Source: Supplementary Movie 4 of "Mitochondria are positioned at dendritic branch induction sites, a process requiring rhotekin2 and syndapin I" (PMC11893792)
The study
The authors film cultured primary rat hippocampal neurons while their dendrites grow and branch. They ask how mitochondria are distributed during this process, and what happens when the proteins rhotekin2 or syndapin I (a membrane-binding F-BAR protein) are depleted by RNAi.

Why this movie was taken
It is the example for syndapin I RNAi; a separate movie shows a scrambled-RNAi control. The neuron was transfected at day 4 in culture and filmed live at day 7 by 3D spinning-disc microscopy, one full z-series every 10 s. Red is farnesylated mCherry, which marks the plasma membrane and so the cell's shape; white is MitoTracker, which marks mitochondria. Single panel, animated in Imaris, so recorded frames are repeated or blended in playback. For the analysed period, mitochondria may also appear as reconstructed spots with trajectory lines. The line labelled 3 µm and the numbered white points are software overlays; the full legend explaining added elements was not available. No clock is visible in the frames seen.

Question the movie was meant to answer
In a syndapin I-depleted neuron, where are mitochondria along the dendrite over time, and how does this relate to any change in dendrite shape?

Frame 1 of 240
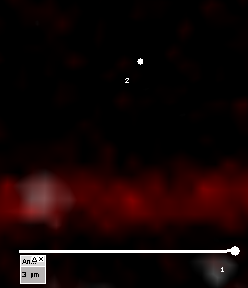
This is a short stretch of dendrite, well under a micrometre thick, from a young hippocampal neuron still building its arbor. In such neurons, new branches generally begin as actin-driven membrane protrusions. Mitochondria, carried along microtubules by kinesin and dynein and held in place by tethers, supply ATP and buffer calcium locally. Syndapin I binds and shapes membrane through its F-BAR domain and, in other work, links it to actin nucleators such as Cobl during branching. RNAi should have lowered its level here, though no marker in this movie reports that. The experiment asks whether mitochondria still take up and keep positions along the shaft without it, and whether shape changes occur where they sit.

At the start, the farnesylated mCherry outlines an unbranched shaft with uneven membrane signal, perhaps small folds or local membrane accumulation. A very faint nub on one side is too weak to call a protrusion. MitoTracker shows one compact mitochondrion, or an unresolved cluster, about 0.7 µm across near one end of the segment; the remaining 2 µm or so of shaft has no clear mitochondrial signal. A second MitoTracker patch lies outside the mCherry-marked shaft, so it probably belongs to an untransfected neighbour, since the dye labels all cells. One frame cannot show whether the mitochondrion is anchored or paused in transit.

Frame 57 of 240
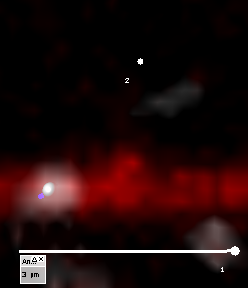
The dendrite is probably beginning a small membrane protrusion, while its mitochondrion stays nearly in place. One flank of the shaft now bulges outward by about 0.2-0.3 µm, with concentrated farnesylated mCherry. The whole shaft looks brighter, perhaps from a focus change, but this bump stands out from the neighbouring edge. A local actin push is the likely cause; a passing membrane fold could look the same, and only further outgrowth would mark a branch start.

The tracked mitochondrion has shifted by less than 0.2 µm, partly along with a slight shift of the shaft. That favours tethering or a pause over motor-driven runs, which can cover micrometres within one 10 s interval. It lies roughly 1 µm from the bulge, whose base has no clear MitoTracker signal. Diffusing ATP could easily cover that distance, so the separation does not imply an energy shortage, nor does it show an effect of syndapin I loss. A new elongated MitoTracker patch outside the shaft probably belongs to an unlabelled neighbouring neurite.

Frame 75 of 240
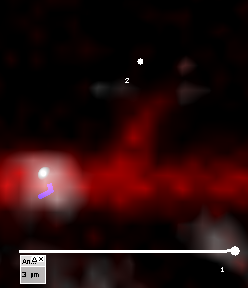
The dendrite has now pushed out a real protrusion, confirming that the earlier bulge was its start. The farnesylated mCherry shows a tapering, slanted process about 1 µm long on a broadened base. Growth this local probably reflects actin polymerising against the membrane, though actin is not labelled. It could still be a transient filopodium; persistence, and in time microtubule entry, would make it a branch. Whatever syndapin I remains, this neuron can still start an outgrowth.

The mitochondrion has not followed. Its track shows only a short, bent excursion, and its latest shift of about 0.25 µm is mostly across the shaft, partly with the shaft itself. This fits jitter around a tether or a pause. It stays over 1 µm from the base, where no clear MitoTracker signal appears, so this outgrowth began without a detectable mitochondrion at its foot. Whether depletion causes that needs the control. The elongated MitoTracker patch outside the shaft did not persist in that form, so my neighbouring-neurite reading is less secure; it may be background.

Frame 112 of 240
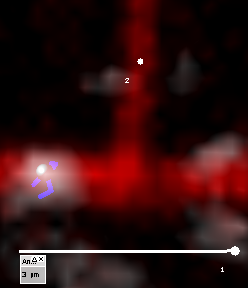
The dendrite keeps driving this protrusion outward: the mCherry-marked process lengthens from about 1 µm to 1.8 µm, then beyond 2 µm, leaving the field. It also swings from slanted to nearly upright, so it is still flexible. Sustained actin assembly and membrane supply probably power this. The broad, membrane-rich base suits a nascent branch, but an exploratory filopodium remains possible, because nothing here reports microtubule entry.

The original mitochondrial patch stays in the shaft, about 1.2 µm from the base. Its brief detection as two spots and return to one more likely reflects a compact cluster near the resolution limit than fission and fusion; the broken track therefore says little about transport. A second MitoTracker signal crosses the shaft on the other side of the base as an oblique streak, its inner end only about 0.4 µm from the middle of the base, then shifts outward to the shaft's edge. That is the nearest MitoTracker has come to the outgrowth. It may be a mitochondrion passing through, but its oblique course, running beyond the mCherry outline, suits one in a crossing neighbour better. Neither patch occupies the base, and the faint signal beside the protrusion was there before the process reached it, so it is probably outside.

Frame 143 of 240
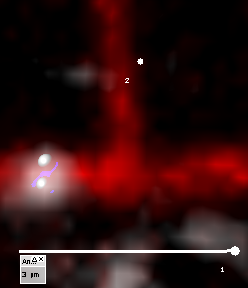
The protrusion persists and stays flexible while its foot stays within about 0.1 µm of the same place on the dendrite. Its mCherry-marked outer part swings about 0.5 µm toward the mitochondrion's side in a single recorded step, pivoting on the broad base. The unchanged position afterwards is the same recorded image on display, so it does not show that the process came to rest. It still leaves the field, so further growth cannot be judged. Such bending fits a thin, actin-rich process lacking a stiff microtubule core, though microtubules are unlabelled. Persistence favours a nascent branch without proving one.

The second MitoTracker patch across the base has gone from the shaft, so it was not a settled mitochondrion; it may have passed through, left the imaged depth, or belonged to a crossing neighbour. A brighter patch has appeared beyond the opposite edge of the shaft, roughly in line with the protrusion, but no mCherry accompanies it, so it most likely lies in an untransfected neighbour. The original patch keeps its place about 1 µm from the base. Its return to two spots roughly 0.3 µm apart again suggests an unresolved cluster rather than fission. The faint signal beside the process shifted the same way as the process, but it still lies mostly outside the membrane, so mitochondrial entry is not shown. The base still has no clear mitochondrion.

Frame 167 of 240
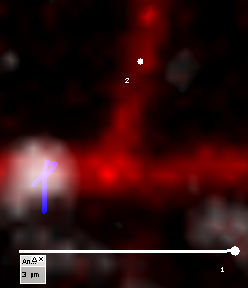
The protrusion persists but has not stiffened. Its mCherry-marked outer part swings back upright, then leans away from the mitochondrion, moving about 0.6 µm in two steps while its foot stays in place on the shaft. Its membrane signal also becomes patchier, with a dim stretch partway along. That could mean local thinning, uneven membrane or a bend out of focus, but the process is not retracting within view. Swinging both ways fits a flexible actin-based process, so its status as a branch remains open.

The MitoTracker patch still sits about 1 µm from the base. A track jumps about 0.7 µm across the shaft to a spot just outside the mCherry outline, most likely because the software linked a background or neighbouring-cell signal. The spots then end while the patch remains, because the analysed period closed or detection failed; the organelle did not leave. The bright patch beyond the opposite edge of the shaft extends toward the shaft, then largely disappears. It carries no mCherry and never fills the base, so it probably belonged to a neighbour. The faint signal beside the process did not follow this swing, so its earlier shared shift was probably coincidental. No clear mitochondrion occupies the base or process.

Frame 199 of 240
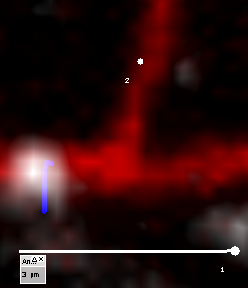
The dendrite is maintaining its protrusion rather than retracting it. The dim stretch has filled in, so the farnesylated mCherry now runs continuously from the shaft to beyond the field; the earlier patchiness was probably a bend out of focus or uneven membrane, not lasting thinning. The process is still slender partway along and wider further out, and it leans about 0.2 µm farther from the mitochondrion, a smaller shift than its earlier swings. Membrane signal at the foot has spread into a broad wedge, perhaps from membrane redistribution as the root reshapes. This persistence suits a nascent branch, but microtubule entry remains untested.

The MitoTracker patch is slightly more compact, but its centre has not moved measurably. It is still being held in the same stretch of shaft while the process swings, and nothing here looks like directed transport. The track only loses older segments, so it adds no new motion. The faint signal beside the process stays outside the membrane, and neither base nor process contains a clear mitochondrion.

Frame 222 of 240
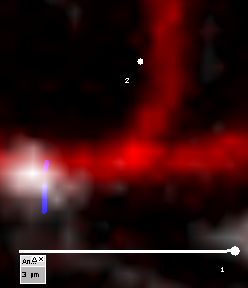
The protrusion is still maintained, and its root is still mobile. Its slender stretch near the shaft first evens out along a slanted path. In the latest step, the root and lower stretch move about 0.2 µm farther from the mitochondrion while the outer part hardly moves, so the process stands more upright rather than leaning further. Its lower part looks about a fifth wider, no wider than the process was soon after it grew out. A small change like this could be filling with cytoplasm, but defocus or overlapping folds would do the same, so it is not evidence of consolidation into a branch. At the foot, the broad wedge of membrane has drawn in to a bright focus, so its earlier spread was only temporary.

The MitoTracker patch spreads, then becomes more compact again in nearly the same place, with a faint lobe on the base-facing side that lies largely along the shaft's edge. This looks like rearrangement within a held cluster, or a neighbour's signal beside it, rather than transport. A weak patch overlapping the shaft beyond the base came and went, so it had not settled there. The faint speck at the foot is barely above background, leaving the growing process without a clear mitochondrion.

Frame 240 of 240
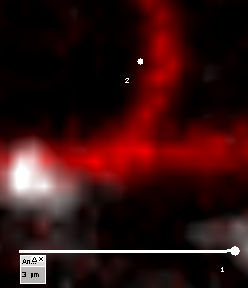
The dendrite ends the movie with its protrusion still attached and bending, but without clear consolidation. The mCherry-marked process bows: its root and its outer part both move about 0.15 µm back toward the mitochondrion's side while the middle stays put. Its lower width is back within the range seen since it formed, so nothing shows it thickening into a branch. Membrane at the foot spreads into a wedge again, so the root is still remodelling. A nascent branch and a long-lived filopodium both remain possible.

The MitoTracker patch is brighter, with a main and a weaker peak, and its brightest point is about 0.1 µm farther from the base, now roughly 1.5 µm away. Rearrangement in a held cluster fits, but the peak lies at the shaft's edge, so a neighbour may contribute. Signal near the foot remains close to background.

In this neuron, then, an outgrowth formed and lasted without a detectable mitochondrion settling at its base. Whether syndapin I loss causes that separation needs comparison with controls and many more sites.

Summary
A dendrite branches by pushing membrane outward with actin; microtubule invasion can later stabilise the process as a branch [PMC4559444]. In earlier work on hippocampal neurons, syndapin I gathers at future branch sites before the protrusion appears [PMC8282341]. Mitochondria travel on microtubules or are held locally, supplying ATP and buffering calcium. Each recorded image is held for about 18 playback frames. If those images are consecutive 10 s recordings, frames 57 to 240 span about 100 s; frames 1 to 56 repeat one image.

The farnesylated mCherry outlines an unbranched shaft at frame 1, a small bulge at frame 57 and a process about 1 µm long at frame 75. By frame 112 the process exceeds 2 µm and leaves the field. It then persists to frame 240, bending both ways while membrane at its root spreads and gathers. The root stays nearly fixed at first, then slides about 0.2 µm at frame 222 and partly back. The process never widens lastingly, so nascent branch and long-lived filopodium both remain possible.

The main MitoTracker patch stays 1-1.5 µm from the root, probably as a held cluster. Its spot splitting and the later track jump more likely reflect detection errors than fission or transport.

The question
The movie answers this partly. In this syndapin I RNAi neuron, the main mitochondrial signal stays in the shaft to one side of the outgrowth before, during and after initiation (frames 1, 57, 75, 143, 199, 240). No clear mitochondrion settles at the root or enters the visible process. The nearest approach is an oblique streak crossing the shaft on the other side, about 0.4 µm from the middle of the root around frame 94; it is farther out by 112 and gone by 130, and may belong to a neighbour. Initiation and persistence therefore did not require a detectable mitochondrion at the root. In two scrambled-RNAi movies from the same study, by contrast, a MitoTracker patch lies at the root as the process forms. This difference fits uncoupling of mitochondrial position from branching sites after syndapin I loss, but does not prove it: single examples are compared, knockdown is not reported, and dim mitochondria could be missed.

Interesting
1. The outgrowth swings about 0.5 µm each way on a persistent root (frames 143, 167, 199). It may lack a stiff microtubule core. Moderately sure of the flexibility, unsure of the cause. Image actin with microtubules or EB3, and compare the swing with control processes.

2. The shaft shifts toward the process side, after outgrowth by about 0.4 µm beyond the root but only 0.2 µm on the mitochondrion's side, so it tilts (frames 75 to 240). The process may be pulling on its parent dendrite. Low confidence, because the shaft was already moving that way before a process was clear (frames 1 to 75), and drift or reshaping could do this. Use fiducial beads, then sever the process by laser and look for recoil.

3. The main MitoTracker patch creeps about 0.3 µm along the shaft away from the outgrowth between frames 57 and 240, too slowly for a sustained motor run. A loose tether, slow rearrangement of a cluster or an overlapping neighbour could each do this. Low confidence. Its brightening is not good evidence of a mitochondrial change, because mCherry brightens too. Express a mitochondrial matrix protein only in transfected cells and track it against marks on the shaft.

